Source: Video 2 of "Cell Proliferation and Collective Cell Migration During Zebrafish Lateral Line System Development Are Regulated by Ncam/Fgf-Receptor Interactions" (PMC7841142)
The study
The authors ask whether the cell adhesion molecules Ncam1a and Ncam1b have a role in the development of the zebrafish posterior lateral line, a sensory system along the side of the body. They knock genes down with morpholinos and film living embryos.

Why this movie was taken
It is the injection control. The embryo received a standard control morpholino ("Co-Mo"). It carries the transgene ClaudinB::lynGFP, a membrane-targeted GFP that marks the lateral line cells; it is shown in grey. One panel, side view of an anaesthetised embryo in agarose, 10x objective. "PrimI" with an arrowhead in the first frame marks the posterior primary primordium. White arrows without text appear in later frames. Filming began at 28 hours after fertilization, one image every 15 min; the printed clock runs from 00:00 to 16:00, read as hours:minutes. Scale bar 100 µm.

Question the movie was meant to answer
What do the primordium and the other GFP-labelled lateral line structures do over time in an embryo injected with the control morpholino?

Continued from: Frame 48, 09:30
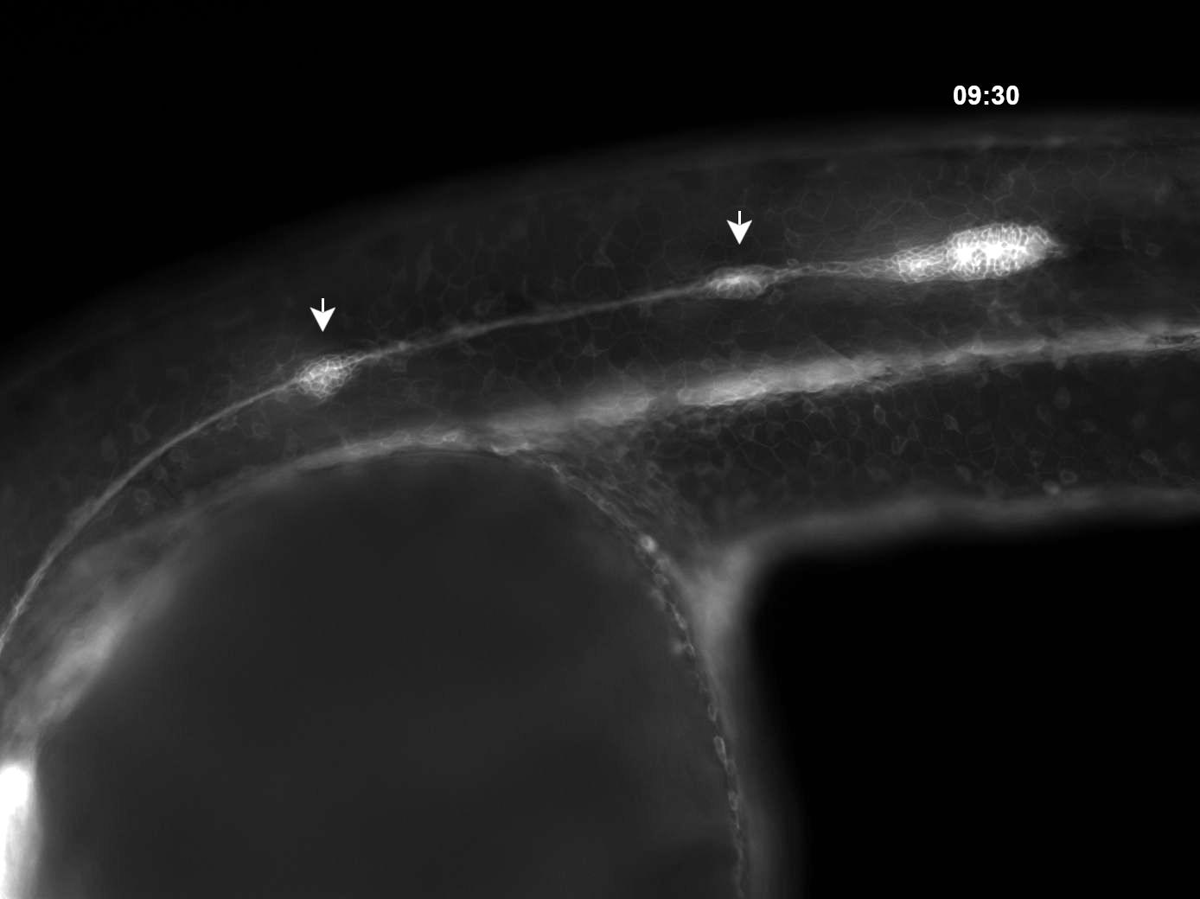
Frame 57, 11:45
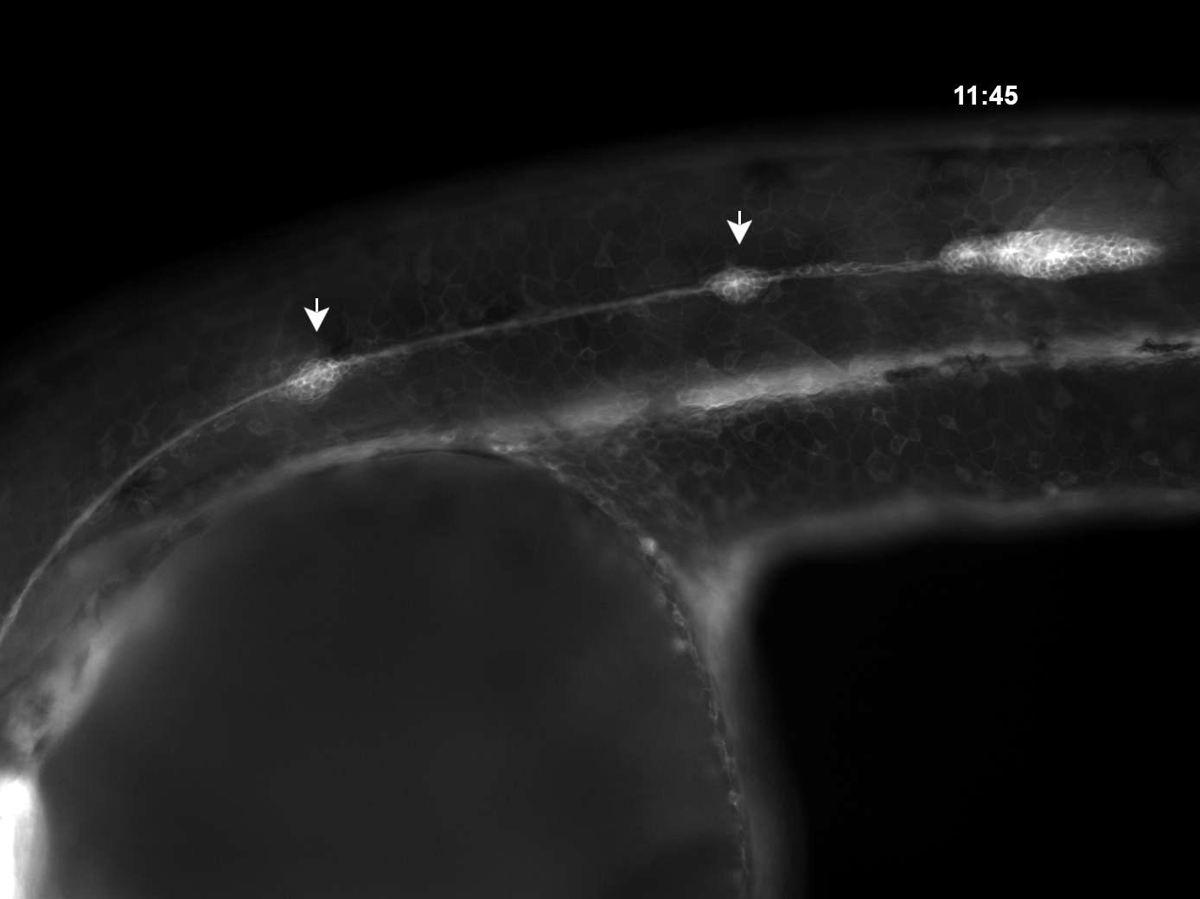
PrimI partly overcomes its stall and now begins to leave a third rosette behind. Leading cells push tailward again as a thin file from about 09:45, while the rear cells go on closing until about 10:30, compacting the group to roughly 125 µm. The file then broadens as followers fill in. From 10:45 the tip gains about 35 µm in an hour and the next-to-last rosette about 15 µm, while the rear rosette barely moves, so the group stretches to about 175 µm.

The front's stall was therefore temporary, but the tip resumes at only about 35 µm/h, roughly two-thirds of its earlier speed. Recovery by narrow, protruding leaders suggests regained traction or guidance, though Cxcl12a signalling is not visible. The rear rosette, which had been moving at about 40 µm/h, stops within half an hour, unlike the first two, which slowed over hours. A shallow constriction now sets it off, but it remains broadly joined to PrimI, so deposition is only starting; a brief pause cannot yet be excluded.

The second proneuromast stays in place and rounds up from its spindle shape. It took only two to three hours from first lagging to stop, against about five for the first. Its chain to PrimI stays continuous at one to two cells wide, again showing that adhesion outlasts separation.

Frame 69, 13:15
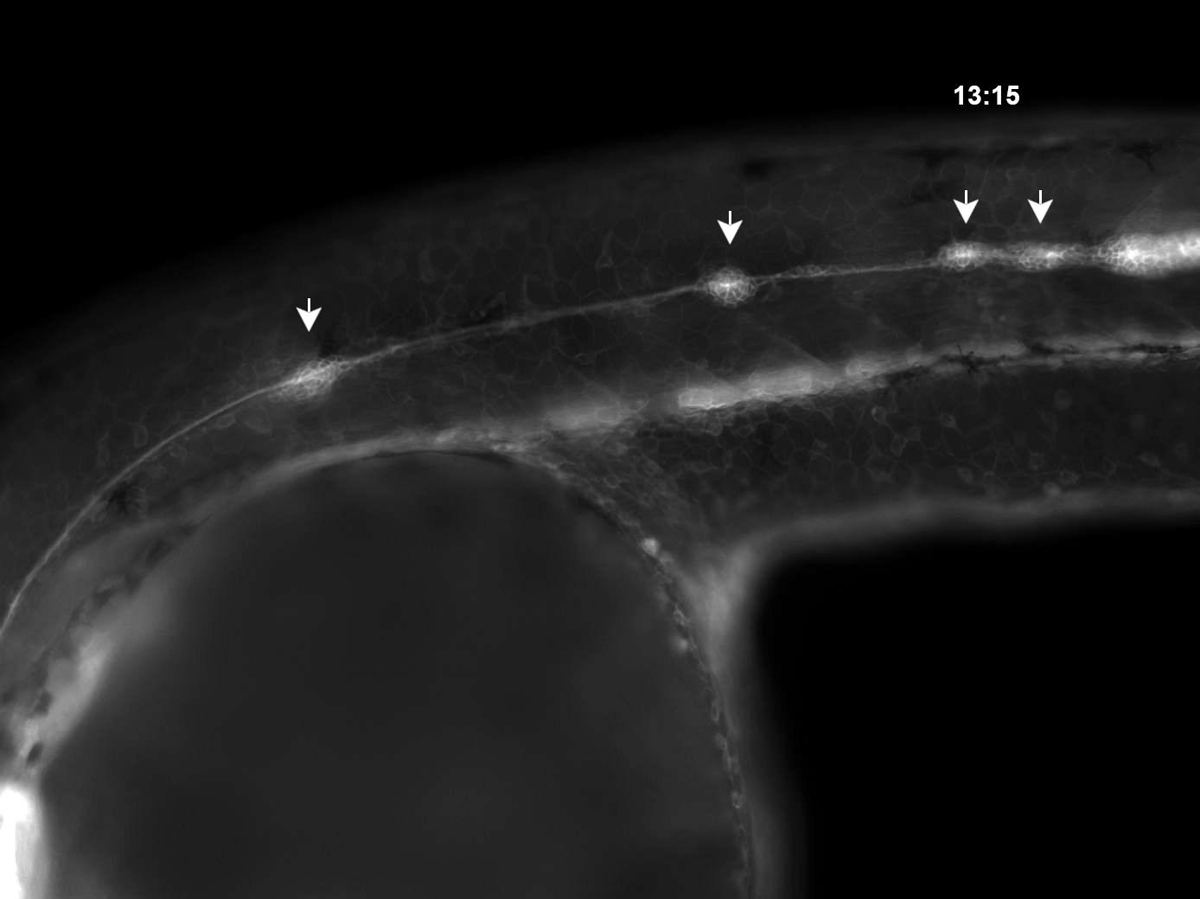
PrimI leaves two proneuromasts behind in close succession, so the third rosette's lag was true deposition, not a pause. That rosette stays in place while the group moves on. The next one lags without stopping: from 12:30 to 13:15 it gains about 20 µm, while the rosette ahead of it gains nearly twice as much. By 13:00 a neck of few, elongated cells separates it from PrimI, whereas the two trailing clusters remain joined by a broader bridge. Both keep bright apical centres.

They lie only about 70 µm apart, against about 190 µm and 330 µm for the earlier intervals, but the fourth is still travelling, so this spacing is not final. The stall probably contributed: the rosettes had crowded together, and little distance was covered between releases. A loss of rear motility across two rosettes is an alternative. The first two proneuromasts stay settled, shifting only a few micrometres headward. PrimI's tip leaves view just after 12:15, so its remaining length and leading-edge speed are unknown.

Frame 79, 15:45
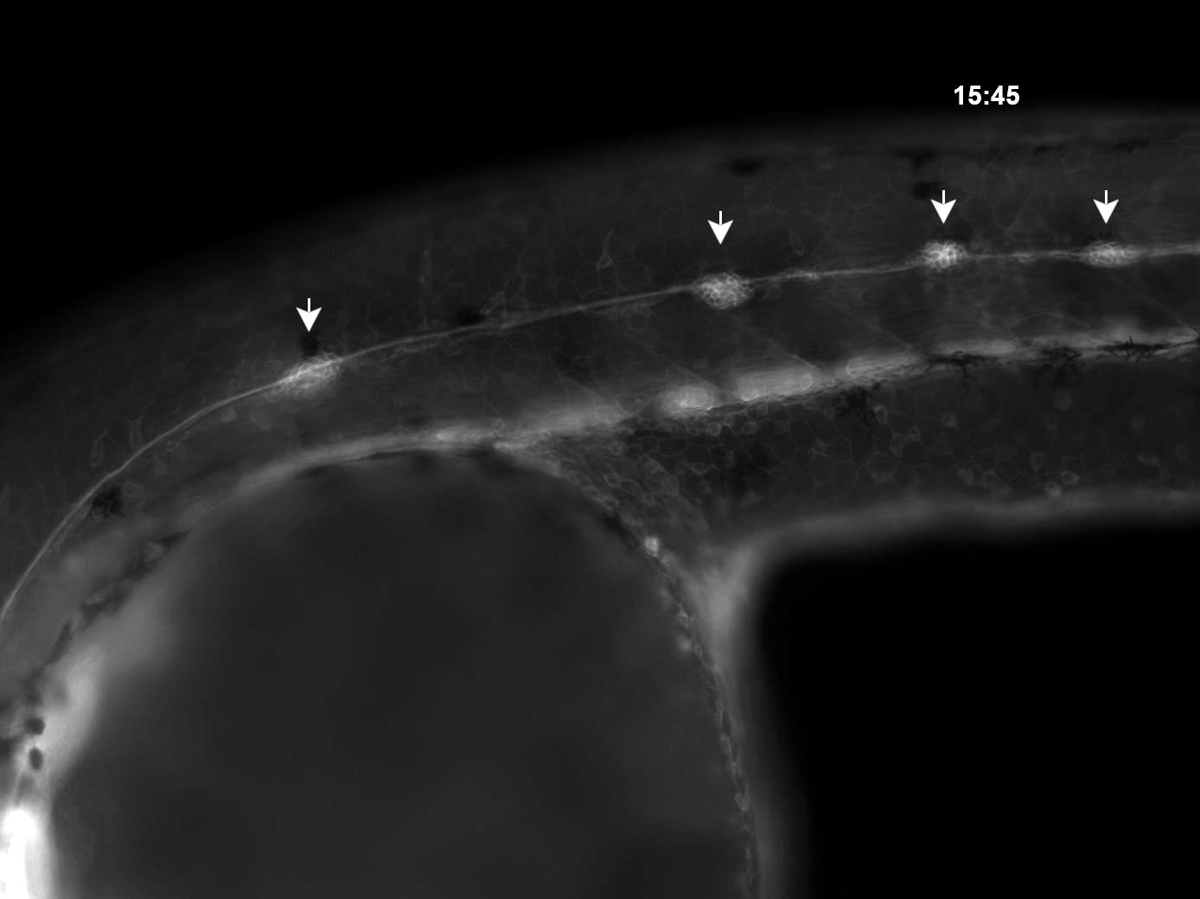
The third and fourth proneuromasts are spacing out and maturing as PrimI leaves the field. The fourth keeps travelling tailward by about 40 µm until 15:00, while PrimI's rear edge covers about 60 µm, then slows to a few micrometres over the last 45 minutes. A thin neck to PrimI therefore does not mean that a cluster has stopped. By 15:45 PrimI's rear is gone from view, leaving only a cell chain behind. The fourth now lies about 130 µm from the third, so final spacing depends on how long a cluster goes on trailing as well as on when its neck forms.

The broad bridge between them draws out into a strand one to two cells wide, probably by cell stretching and intercalation. The third rounds up around a bright centre while shifting about 15 µm headward. The second shifts several micrometres that way too, and the muscle-segment boundaries below the line move about 10 µm in the same direction, so tissue movement probably contributes, along with compaction of the third's cells.

By about 44 hours after fertilization, this control embryo has four proneuromasts on one unbroken chain. No second primordium is evident here.

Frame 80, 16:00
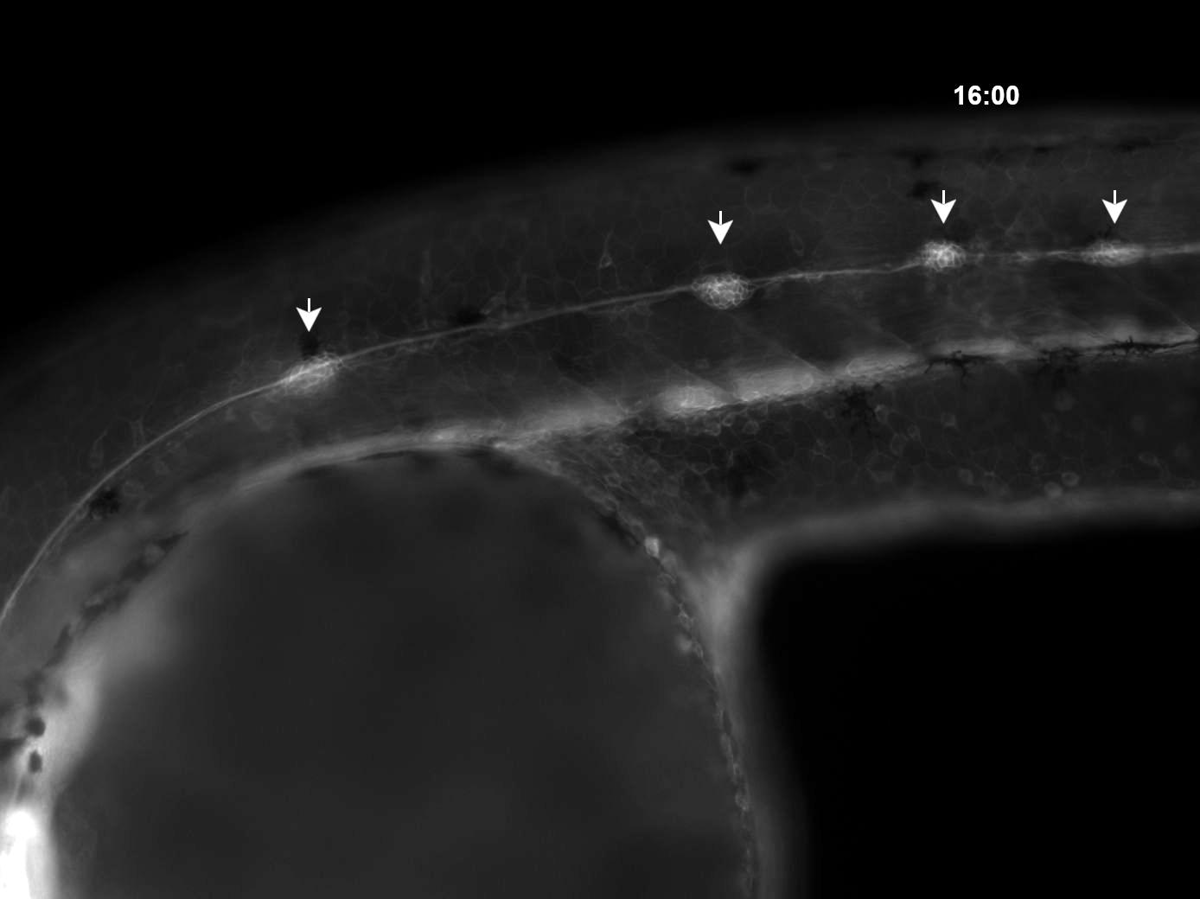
The lateral line is holding its pattern at the end of filming, 44 hours after fertilization. All four proneuromasts are nearly still: the first three move by no more than about 3 µm, and the fourth creeps only 1–3 µm further tailward. The fourth's steps have been shrinking since 15:00, so it is close to settling but may not have finished. Like the first proneuromast, it may keep some motility, or be pulled through its chain, after PrimI has gone.

The chain stays unbroken, and the cells in it still look few and elongated, consistent with interneuromast cells maintaining their junctions.

Over 16 hours this embryo shows the control baseline: PrimI migrates collectively, nearly stalls once and deposits four proneuromasts, at successive intervals of about 330, 170 and 135 µm. No second primordium becomes evident. Any role for Ncam1a or Ncam1b requires comparison with knockdown embryos.

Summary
The posterior lateral line forms as PrimI, a cohesive migrating group, leaves rosettes behind on a cell chain. In other zebrafish work, Cxcl12a guides migration, and Wnt and Fgf signalling organise the front and rear. In this movie, PrimI's tip moves tailward at about 55 µm/h until 08:00. The first proneuromast lags by 01:00 and creeps ever more slowly until about 05:45. The second is released around 07:15–08:00, after travelling for hours as an organised rosette, so assembly and release appear separable; it is still by about 08:45. PrimI's front nearly stalls from 08:30 while rear cells catch up; from about 09:45 narrow leaders advance again, at about 35 µm/h. A third rosette stops abruptly at about 10:30. The fourth trails PrimI until about 15:00 and has almost settled at 16:00. All four remain joined by thin strands, probably interneuromast cells, at final intervals of about 330, 170 and 135 µm.

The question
In this control embryo, PrimI migrates tailward as one group, deposits four proneuromasts in sequence, and leaves a continuous chain between them. The movie answers this clearly within the field: 00:00 shows PrimI before separation, 03:30 the first proneuromast, 08:00 the second departing, 11:45 the third rosette at PrimI's rear, and 16:00 all four. The answer is partial beyond that. PrimI's tip leaves just after 12:15, so completion of migration and terminal deposition are unseen. No second primordium is evident by 44 hours after fertilization, but a later or faint one cannot be excluded. One control embryo cannot reveal what Ncam1a or Ncam1b does.

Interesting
First, PrimI's leaders nearly stall between about 08:30 and 09:30 while followers advance, and the rosettes crowd together. Slowing leaders by altering Cxcl12a has a similar concertina effect in other work (PMC12190344), so followers probably generate their own traction. I am confident of the stall, but unsure of its cause. The wild-type sibling in Supplementary Video 1 advances steadily at about 75 µm/h without such a stall, so it may be particular to this embryo. Imaging Cxcl12a, Cxcr4b and protrusions in more embryos, and blocking Rac only in followers, would test this.

Second, intervals between proneuromasts shorten, from about 330 to 135 µm. Slower migration, changing release timing or a smaller PrimI could explain it. The later intervals are also the shorter ones in the wild-type sibling, whose PrimI does not stall, so the stall need not be the whole cause. Counting cells and tracking speed across uninjected and control embryos, then altering Fgf or proliferation, would separate these causes.

Third, deposited proneuromasts creep tailward at first, then drift headward: the first by about 25 µm from 05:45, the second and third by about 15–20 µm. Chain tension or residual motility could drive the creep. The muscle-segment boundaries below the line move headward throughout, and further, and the sibling's proneuromasts reverse too, so tissue movement probably explains much of the reversal. I am fairly sure of both movements, less of their causes. Cutting the chain by laser and tracking skin and muscle beside each proneuromast would distinguish them.

